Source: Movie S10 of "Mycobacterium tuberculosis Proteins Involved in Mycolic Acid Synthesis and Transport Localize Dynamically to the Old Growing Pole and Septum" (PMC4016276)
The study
The authors express fluorescent fusions of Mycobacterium tuberculosis proteins in the non-pathogenic, rod-shaped bacterium M. smegmatis and film living cells as they grow and divide, to ask where in the cell the enzymes that make mycolic acids (major lipids of the outer envelope) are found.

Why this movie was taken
It is one of a series comparing several enzymes with Wag31, a protein involved in cell elongation and used as a marker of the old pole. mCherry-Wag31 (red) is made constitutively; GFP-KasB (green), a mycolic acid chain-elongating enzyme, is made from an acetamide-inducible promoter. Cells grow at 37°C under agar containing 0.02% acetamide; filming starts after 3 h of pre-incubation. Wide-field fluorescence. Left panel: bright field (blue), GFP and mCherry merged; right panel: GFP and mCherry only. One frame per hour, clock 0 to 14 h. Scale bar 5 µm.

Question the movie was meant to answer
Where is GFP-KasB in the cells as they grow and divide, does this change over time, and how does it compare with the position of Wag31?

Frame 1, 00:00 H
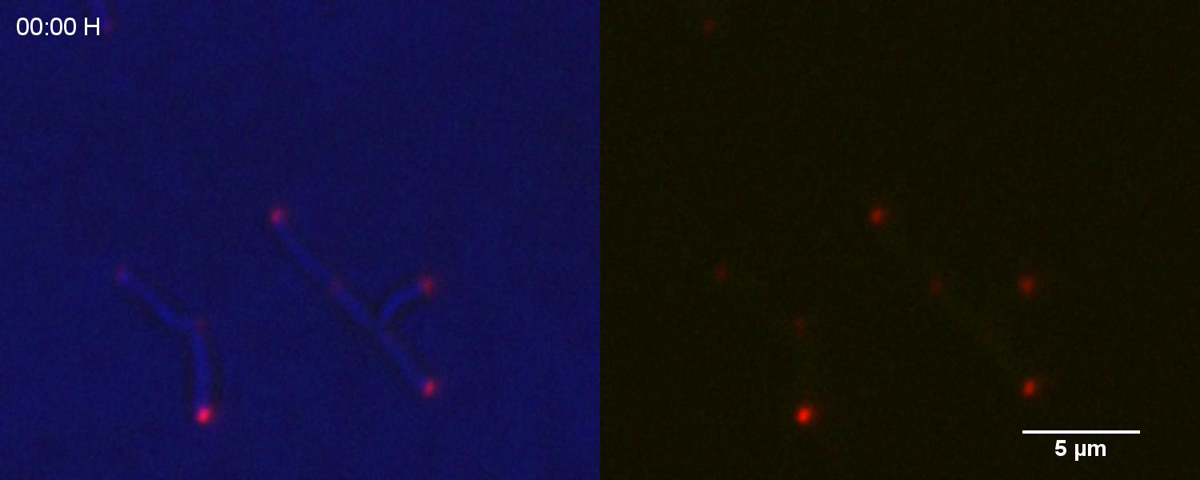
Mycobacteria grow by adding wall at their poles rather than along their sides. Wag31, the DivIVA homologue, gathers at the curved pole membrane and recruits the elongation machinery there; in other work the old pole usually holds more of it and grows faster, and it also appears at division sites, which become new poles. The new wall must be covered with mycolic acids, very long fatty acids whose chains are extended in the cytoplasm by the FAS-II system. KasB, a condensing enzyme, performs the late extension steps. The experiment asks whether this enzyme sits where envelope is being built or is spread through the cell.

The rods are few, and mCherry-Wag31 already marks their polarity with compact foci at the tips. In the bent pair or dividing cell, one outer pole is much brighter than the other, and a weak focus lies at the bend, probably a septum or freshly made new poles. The Y-shaped group carries foci at its three free ends and fainter ones along its length; its side arm could be a daughter pushed aside after division, or a true branch.

GFP-KasB barely exceeds background, at most a faint diffuse haze along the cells without clear foci. After 3 h with inducer the fusion is probably still scarce, so its location cannot yet be judged.

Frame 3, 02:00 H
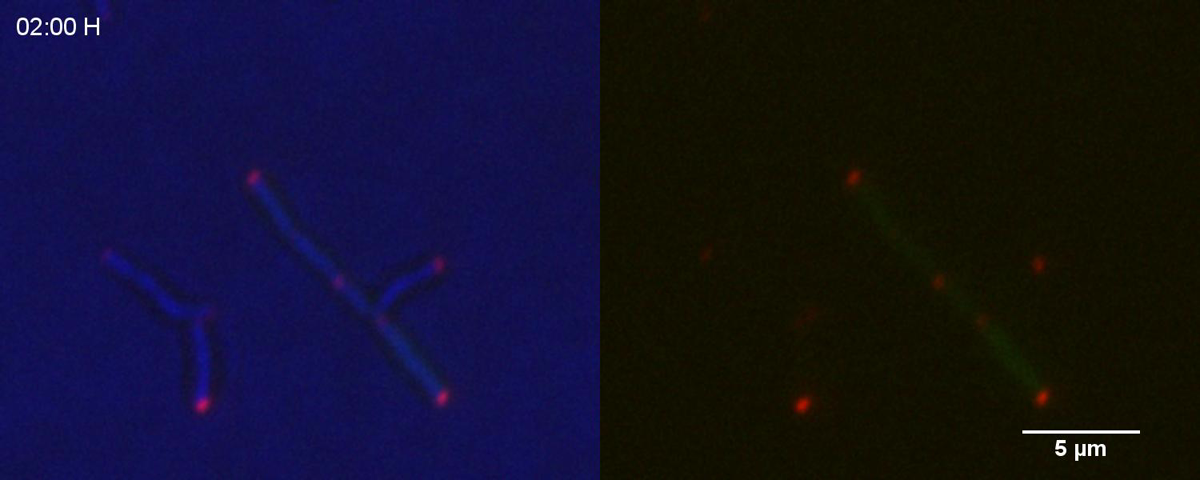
The cells are elongating from their outer ends while GFP-KasB begins to accumulate in only some of them. In the Y-shaped group, the two outer segments of the long axis lengthen by roughly 1 to 2 µm, each capped by mCherry-Wag31, while the short middle segment between the internal foci does not lengthen clearly. This fits wall insertion at tips. Wag31 brightness does not simply predict growth: in the bent pair, the arm with the brightest pole barely lengthens, while its dimmer partner gains about 1 µm. The internal Wag31 foci on the long axis are clearer now, probably marking septa or new poles.

GFP-KasB fills the long axis diffusely, strongest in the lower outer segment, up to but not concentrated at the Wag31 foci. So far it looks cytoplasmic, though still dim. The side arm and the bent pair stay near background, so induction probably varies between cells. The arm's lack of signal favours a separate daughter over a true branch with shared cytoplasm.

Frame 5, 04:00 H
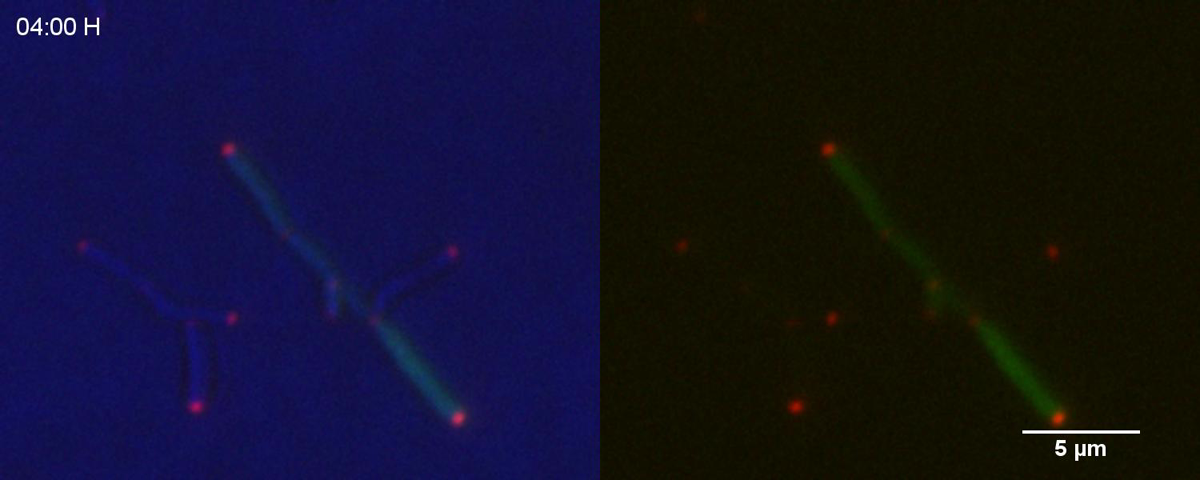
The cells are dividing, and their newly made poles are starting to grow. In the bent pair, the left-hand cell pushes an inner end about 1 µm past its sister, tipped by a brightening mCherry-Wag31 focus, while its outer end also advances. That focus was therefore a young pole. A similar stub emerges at the upper internal focus of the long axis, with faint Wag31 at its base and tip. It runs on from the upper segment in bright field, so it is probably that cell's new pole sliding past its neighbour, though a branch remains possible.

The upper segment's outer pole advances roughly 1.5 µm, and a weak mid-cell Wag31 focus strengthens, probably a septation site. Counting the stub, this site lies close to the middle, about 4.3 µm from the outer pole and 4.2 µm from the inner one. The young inner pole has therefore kept pace with the outer pole, although its Wag31 focus is much dimmer.

GFP-KasB rises sharply, filling the upper and lower segments without a peak at Wag31 foci, which strengthens the cytoplasmic reading. Its abrupt drop at the lower internal focus suggests separate cytoplasms there. The left-hand cell of the bent pair and the side arm remain almost uninduced yet still grow, so growth does not require the fusion.

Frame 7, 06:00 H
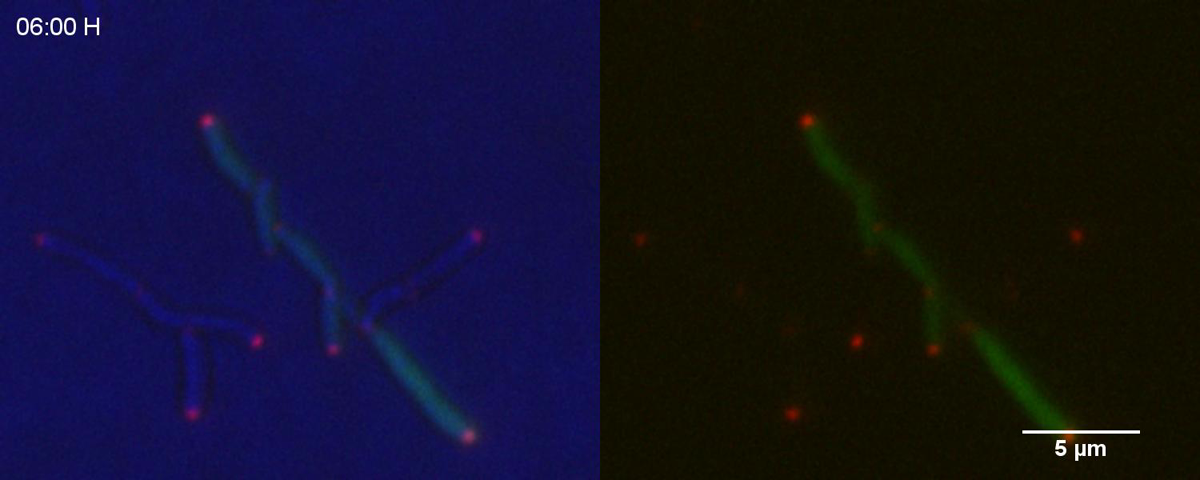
The upper induced cell has now split at the weak mid-cell mCherry-Wag31 focus seen at 04:00, confirming it as a division site. The outer daughter's inner end slides past its sister, and two faint Wag31 foci replace the one, as expected when each daughter inherits a new pole. The outer daughter gains roughly 2 µm and then kinks near its own middle. A very faint Wag31 focus lies at the kink at 05:00, and by 06:00 a short end projects beside it, so this is probably a second division following within about two hours of the first, leaving a daughter only about 3 µm long.

The inner daughter's stub lengthens by 1.2 to 1.5 µm while its tip focus brightens about fourfold, so a young pole is gathering Wag31 as it elongates. GFP-KasB fills the stub continuously with this daughter but is weak in the adjoining middle segment, favouring a displaced pole over a branch.

GFP-KasB brightens in both halves of the upper chain yet stays diffuse, with no peak at growing tips or division sites. That fits a cytoplasmic enzyme. The side arm and bent pair remain near background; a faint mid-cell focus appears in the arm, probably a future septum.

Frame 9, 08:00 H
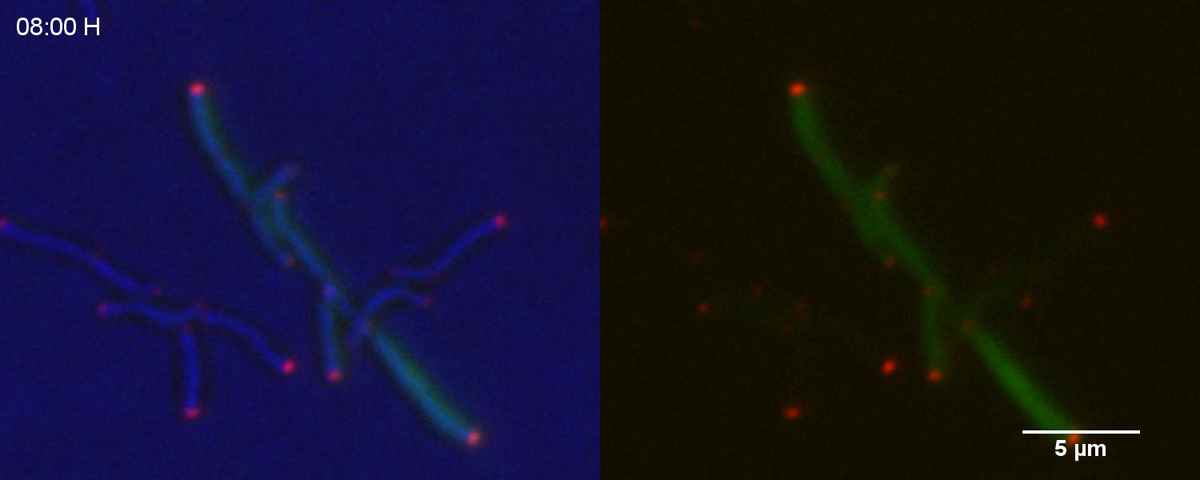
Division now reaches the weakly induced lineages. The left-hand cell of the bent pair has split in two, and so has the side arm, at the faint mid-cell mCherry-Wag31 focus noted at 06:00. In each, the new inner ends carry separate Wag31 foci and slide past one another. The left-hand lineage's two older outer poles each advance about 1.7 µm or more.

In the upper induced chain, new poles grow side by side, and the inner daughter's stub gains another 1 µm. The short middle daughter is now clearly distinct: one end, tipped by weak Wag31, turns out of the chain beside the outer daughter, while its other end keeps sliding along the inner daughter.

GFP-KasB stays diffuse and unpolarised; its broad patch in the chain comes from overlapping cells. The lower segment, richest in fusion and capped by strong Wag31, has stopped elongating at about 6.5 µm. That could be a burden of overexpression or chance, since induced neighbours keep growing. A faint haze in the side-arm daughters, and a weaker one in the horizontal cell of the left group, may be late induction.

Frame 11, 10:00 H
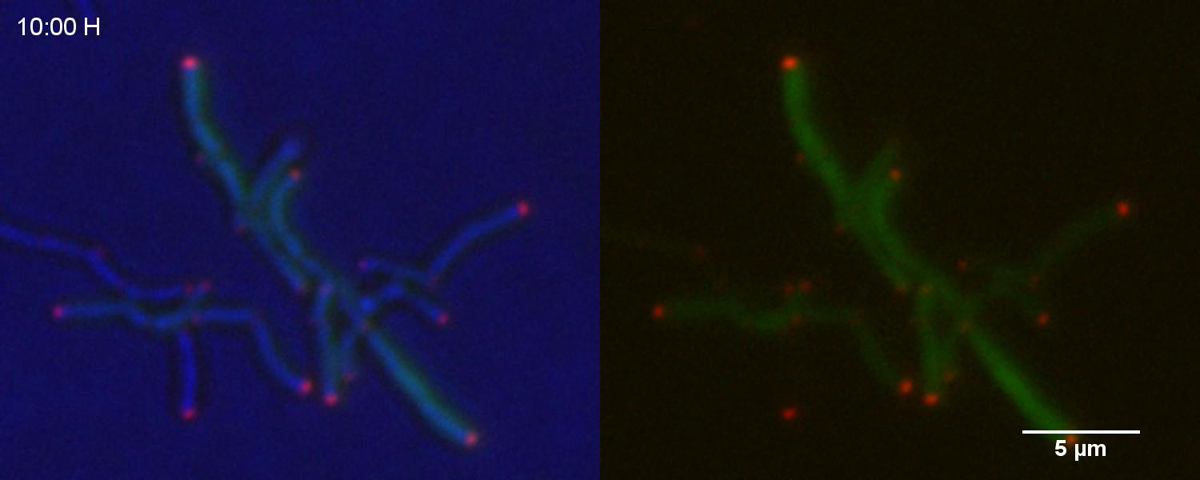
Late induction has now reached most of the formerly dim lineages, and one of them has divided again. In the left group the horizontal cell has split just above the downward cell, where a faint mCherry-Wag31 focus lay at 08:00; the left daughter's inner end, tipped by Wag31, tilts away from its sister. GFP-KasB appears along both horizontal daughters and more weakly in both side-arm daughters, whereas the outermost left-hand cell is barely above background and the downward cell stays dark. Related cells therefore differ in expression, but wherever it shows, the fusion is diffuse, with no accumulation at Wag31 foci on advancing poles. This supports a cytoplasmic enzyme, whose products would have to be delivered to the poles.

Growth continues at both old and young ends: several tips advance 1 to 2 µm and inner poles slide past neighbours. A new Wag31-tipped end emerges beside the upper chain's downward stub. It appears continuous with the inner side-arm daughter crossing the long axis, further favouring separate cells over branching. Faint foci in the upper cell and at bends in the outer side-arm and horizontal cells probably mark coming divisions.

The fusion-rich lower segment still does not lengthen. The dark downward cell's outer pole also hardly moves, so overexpression is not needed to explain a stationary pole.

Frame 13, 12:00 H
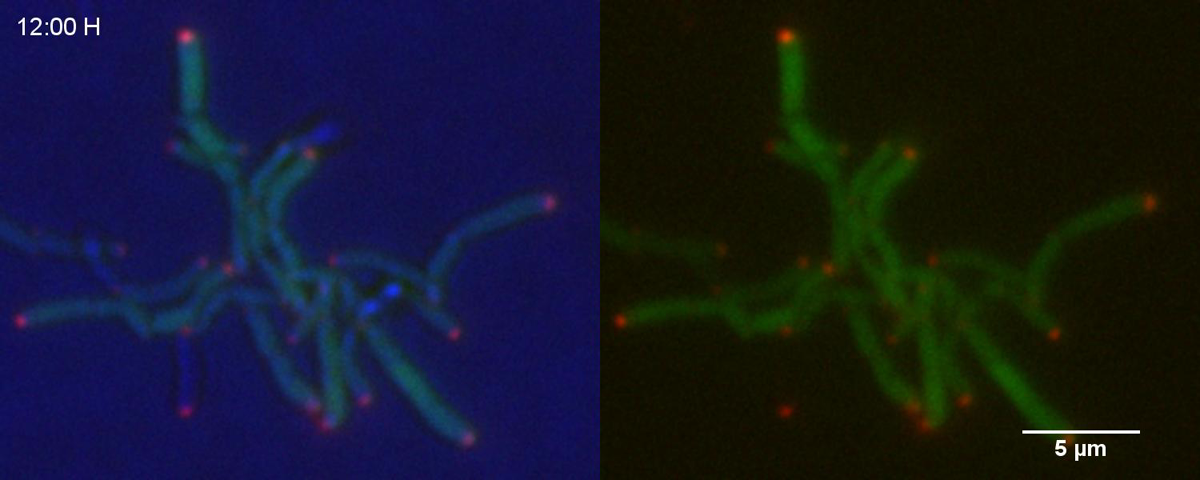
The microcolony is dividing at sites marked earlier, while induction becomes nearly general. The upper cell has split at its faint mCherry-Wag31 focus, leaving two tipped inner ends that slide apart. The horizontal daughters have probably parted at their bends, and the leftmost cell shows a new Wag31-tipped end. The outer side-arm cell has also divided at the focus on its bend: its inner end now runs down past its sister as a separate tip, and a fainter Wag31 focus has appeared further out along the arm. Many old and young poles advance about 1 to 1.5 µm, and another short Wag31-tipped end emerges beside the downward stub.

GFP-KasB rises most in formerly weak cells, more than doubling in the outer side-arm cell against about 1.4-fold in the upper one, so their gap from early-induced cells narrows. Slight defocus may exaggerate the brightness but not this levelling. Even with more fusion, the signal fills cells evenly, without enrichment at growing tips or new division sites.

The downward cell remains dark and stationary despite its Wag31 focus, and is perhaps physiologically inactive. The fusion-rich lower segment is also stationary, so polar Wag31 is insufficient for elongation, and arrest does not track KasB level.

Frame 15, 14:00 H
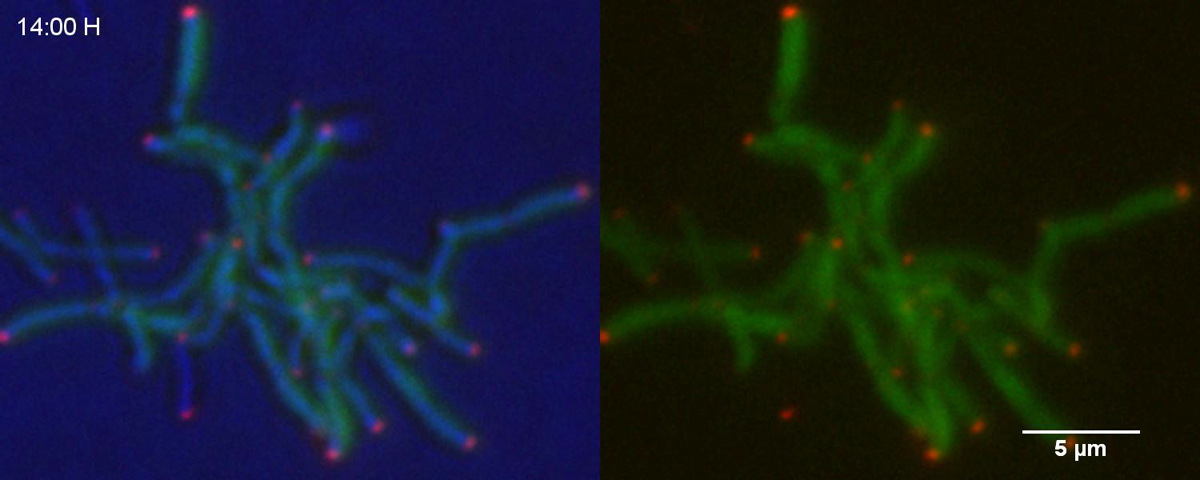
The colony keeps growing from both old and young poles and separating its daughters, with GFP-KasB still diffuse along nearly every rod. The upper cell's outer pole and the right-hand side-arm pole advance about 1 to 1.5 µm, while its young inner pole lengthens about 1 µm as its mCherry-Wag31 focus brightens.

The left horizontal daughter's parting at its bend is now supported by a side stub: its inner end slides past the sister by about 0.8 µm in the first hour and 0.6 µm in the second. That pace matches other young poles, so growth is enough to explain it, although its tip lacks a clear Wag31 focus. The right-hand arm behaves differently, folding from about 40° to nearly 70° at a Wag31 focus on the outside of the bend. This is probably a new septum yielding like a hinge, as in the V-snapping known in mycobacteria (PMC5871693). The leftmost lineage also shows separate Wag31-tipped ends.

GFP-KasB shows no enrichment at isolated advancing tips, where it is dimmer than in the cell body, or at division sites; its central brightness reflects crowded cells. Over the movie its amount changes, but not its distribution, consistent with a cytoplasmic chain-elongating enzyme. The dark downward cell and the fusion-rich lower cell's outer pole remain stationary despite polar Wag31.

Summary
Mycobacteria lengthen at their poles, where Wag31 organises wall building, and division turns each septum into two new poles. From 00:00, mCherry-Wag31 marks the tips. The upper outer pole advances about 9 µm by 14:00, probably including some pushing by neighbours. By 04:00, young inner ends lengthen past their sisters as Wag31 gathers at them. Faint mid-cell Wag31 foci precede many separations: in the upper cell between 04:00 and 06:00, apparently twice in quick succession, in the side-arm and left-hand cells between 06:00 and 08:00, in the horizontal cell by 10:00, and in the upper and outer side-arm cells between 10:00 and 12:00. Repeated polar growth and sliding turn a few rods into a crowded microcolony.

GFP-KasB is barely detectable at 00:00, fills the long-axis cells by 04:00, appears in most weak lineages between 08:00 and 11:00 and occupies nearly all rods by 14:00. Its amount rises, but its distribution stays broad. The downward cell on the left never visibly expresses it or elongates. The lower cell, rich in fusion, grows from about 2.7 to 6.5 µm by 06:00, then shows no further elongation or division.

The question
GFP-KasB spreads along cells at every age, most clearly in isolated segments at 04:00, 08:00 and 14:00, which fits a cytoplasmic enzyme. Wag31 instead forms foci at poles and division sites. I saw no lasting shift of KasB toward either pole as cells grew or divided.

At isolated Wag31-marked tips the fusion is dimmer than in the adjoining cell body, at a median of about 0.6 of it. Free GFP in the matching movie of this series gives a similar 0.55, whereas the membrane transporter MmpL3-GFP reaches about 1.3 and also forms septal bands. The mixed signal at some foci is therefore mostly diffuse GFP lying under Wag31. One round spot at 14:00 does show both, probably a cell tip seen end-on. Wide-field images cannot exclude a small localised fraction hidden by induced expression or cleaved GFP, nor tell where the enzyme is active. At 00:00 the signal is too weak to judge.

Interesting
1. The downward cell begins with the brightest Wag31 focus but stays stationary and dark in GFP. It may be dormant or damaged, so polar Wag31 is not sufficient for growth. I am confident of the arrest but not its cause. A fluorescent D-amino acid pulse with a membrane-potential dye would test activity.

2. Lineages switch on KasB hours apart. Inducer uptake, plasmid copy number or promoter state could vary. The difference is clear, its source unknown. A second acetamide-driven reporter and a copy-number marker, tracked by lineage, would help.

3. Daughters separate in two ways. Most inner ends, including the left horizontal daughter's side stub after 12:00, slide past their sisters by 0.5 to 0.9 µm per hour, as expected from polar growth. The right-hand arm instead folds to nearly 70° at a Wag31 focus by 14:00, suggesting a septum that yields mechanically. My confidence is moderate because hourly frames would miss a snap. Imaging every few seconds with a membrane or wall stain would distinguish snapping from outgrowth.

